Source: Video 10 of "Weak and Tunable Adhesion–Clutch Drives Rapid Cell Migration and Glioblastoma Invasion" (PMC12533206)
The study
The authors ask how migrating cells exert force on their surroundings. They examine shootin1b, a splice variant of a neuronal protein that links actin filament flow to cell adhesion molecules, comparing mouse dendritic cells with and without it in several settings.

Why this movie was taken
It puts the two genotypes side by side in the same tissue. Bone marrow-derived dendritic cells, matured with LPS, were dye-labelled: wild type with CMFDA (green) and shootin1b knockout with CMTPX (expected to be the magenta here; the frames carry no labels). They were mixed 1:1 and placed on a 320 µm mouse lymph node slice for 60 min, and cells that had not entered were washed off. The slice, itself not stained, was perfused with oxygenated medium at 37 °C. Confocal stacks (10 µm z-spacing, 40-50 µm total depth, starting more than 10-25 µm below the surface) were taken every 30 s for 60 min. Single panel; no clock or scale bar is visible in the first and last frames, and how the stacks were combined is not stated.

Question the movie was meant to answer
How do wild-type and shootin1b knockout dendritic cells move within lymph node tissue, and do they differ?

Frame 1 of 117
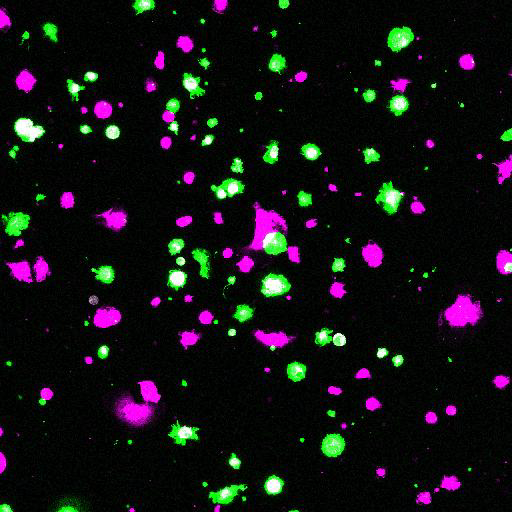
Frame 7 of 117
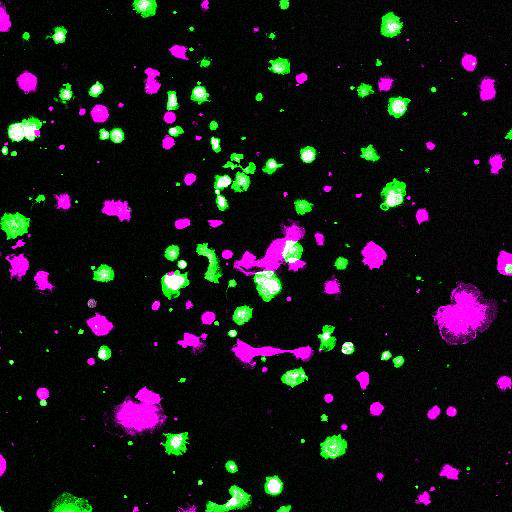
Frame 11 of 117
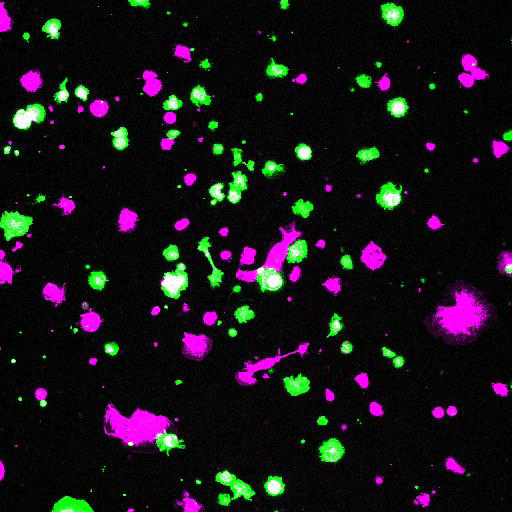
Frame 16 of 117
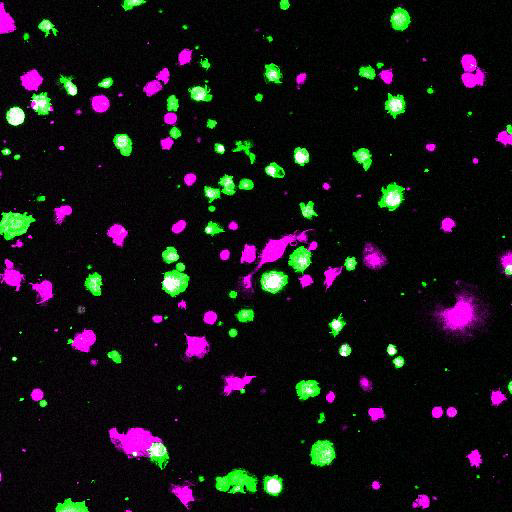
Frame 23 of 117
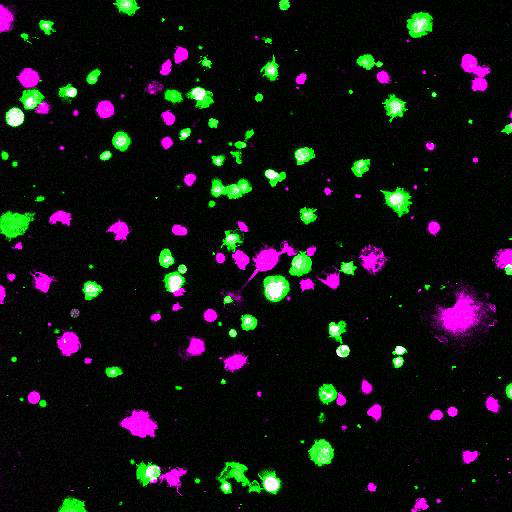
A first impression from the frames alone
The small CMFDA passenger appears to carry a thin, whip-like strand that recurs in new positions. Seen: in frames 1-4 a small CMFDA body has a long, thin curved strand. Short or beaded strands recur beside what is probably the same body around frames 10, 17-24 (reaching toward a neighbouring wild-type cell at 24), 32, 67 and 100-110, after it has joined the knockout. The notes mention the strand only at the start and treat the body as a towed fragment. Inference: a strand that changes direction would fit a living small cell or motile cytoplast with its own process, or a retraction fibre linking the body to the wild-type cell it came from. Either would change the reading of the towing: it could be an active passenger or a leash between genotypes. Identity across all frames is likely but not certain, and the strand is near the noise level.

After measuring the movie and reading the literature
A small passenger body keeps one flexible tail
In one lymph node slice, one small green-dyed body keeps a thin flexible tail for about an hour while a larger cell of the other genotype picks it up, carries it and lets it go; whether the body is alive or debris cannot be told.

What cannot be said comes first. This is one body in one movie, with no nuclear or death marker and no second slice movie, and the only figure of the experiment, S8A, could not be displayed. Cause and life state are therefore untested.

What is seen: among many small dyed bodies in the slice, one green body (the wild-type dye), about 9 px wide, carries a single thin curved tail. A path tracer found at least 20 px of strand in 24 of its 117 frames and in none of 475 measurements on similar bodies. After poor traces are dropped, 31 of 117 frames hold at least 15 px: 8 before pick-up, 21 while carried, 2 after release. The tracer misses strands visible by eye, and gaps are expected for a thin object between planes 10 µm apart. The colour is that of fine green processes, not magenta ones. Only frames 27-54, where pieces pass under another body, are uncertain.

The body lies 12-15 px from magenta cells at first, touches the knockout cell from about frame 25 to 110, and is free by 112 with its tail.

Is the tail a leash? By eye it reaches the wild-type neighbour in a few frames (4-6, 24, 62, 67), but the traced tip is within 13 px of that cell's centre in only 3 of 19 traced frames. At frame 71 the tip is free. The body is then pulled up 59 px and the tail goes with it; from frame 77 the gap is 48-82 px, more than the longest trace. A lasting leash and a fibre fixed in tissue are both excluded; a brief early link is not.

Is it active? The evidence is mixed. Direction changes smoothly (7 degrees between adjacent frames) and the body shows no excess motion after release. But the tail trails the motion no better than chance (10 of 16; 10 of 19), and before pick-up the body moves more than its peers, 1.58 against 0.57 px per frame. A passive process remains most likely, at about 62%.

So the observation is confirmed; of the interpretation, a process belonging to the body is supported, a lasting leash is excluded and active motion is open. The nearest opened papers are neutrophil tethers that stay on the cell as slings (PMC8230032), beaded processes of apoptotic monocytes (PMC4490561) and corpse gathering by astrocytes (PMC3312890). New here is only the single carried and released tailed body.

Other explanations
1. Living small cell or motile cytoplast with its own active process, about 20%. For: faster than other small bodies before pick-up, and strand direction not explained by trailing. Against: no excess motion after release (5 steps); smooth direction change. 30 s sampling cannot show beating.
2. Leash to the wild-type neighbour: about 5% as a lasting link, perhaps 25% as an early one (overlaps the other rivals). For: by eye the strand reaches the neighbour's edge at frames 4-6, 24, 62 and 67. Against: the traced tip is within 13 px of its centre in only 3 of 19 traced frames before 72, and 15 px or more away in 14; the tip is free at 71; the neighbour does not follow the jump; from 77 to 117 the gap is 48-82 px, beyond the longest trace of about 45 px.
3. Thread of carried debris or loose fibre stuck to the body, about 10%. For: smooth curve, one end on the body, trailing at chance. Against: same dye colour as the body. A fibre fixed in the tissue is excluded by the jump.
4. Noise or unrelated strands, about 3% for the whole series. For: thin, faint, uncertain at 27-54, traced in only 31 of 117. Against: 0 of 475 controls.

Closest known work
PMC8230032 (opened in part), nearest for the strand: neutrophil tethers about 200 nm thin and up to 20 µm long; long detached tethers do not retract quickly and stay on the cell as slings; cytonemes of similar size form without flow. Same: a thin process that stays on its cell. Differs: rolling or adherent neutrophils, no towing, no tissue slice.
PMC4490561 (opened in part): apoptotic THP-1 monocytes put out beaded protrusions up to eight times cell length that shear into apoptotic bodies. Same: long thin process on a myeloid-type body. Differs: several per cell, in vitro, no towing.
PMC3312890 (opened in part), nearest for the carriage: astrocytes gather and engulf dead cells. Differs: cell type, no strand, no release in the passages read.
PMC11473597, PMC5674152 (abstracts only): retraction fibres with migrasomes break and detach. Differs: vesicles left behind.
PMC13419584 (abstract only): neutrophil-derived cytoplasts in lung; no tail or towing in the text shown.
Left as new: one tailed body carried and released by a dendritic cell in a lymph node slice (n = 1).

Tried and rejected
A skeleton-based detector missed obvious strands and was replaced. Fixed tissue fibre: rejected by the jump. Lasting leash: rejected by the gap. Passive trailing as a general rule: tested and not supported, so the earlier wording that swings follow the carrier is withdrawn except for the one jump. Pointing away from the carrier (21 of 21) is not used, because the tracer is biased. Beating: not testable at 30 s. Micrometre scale: not available. A search for elongated neutrophil-derived structures found no match.

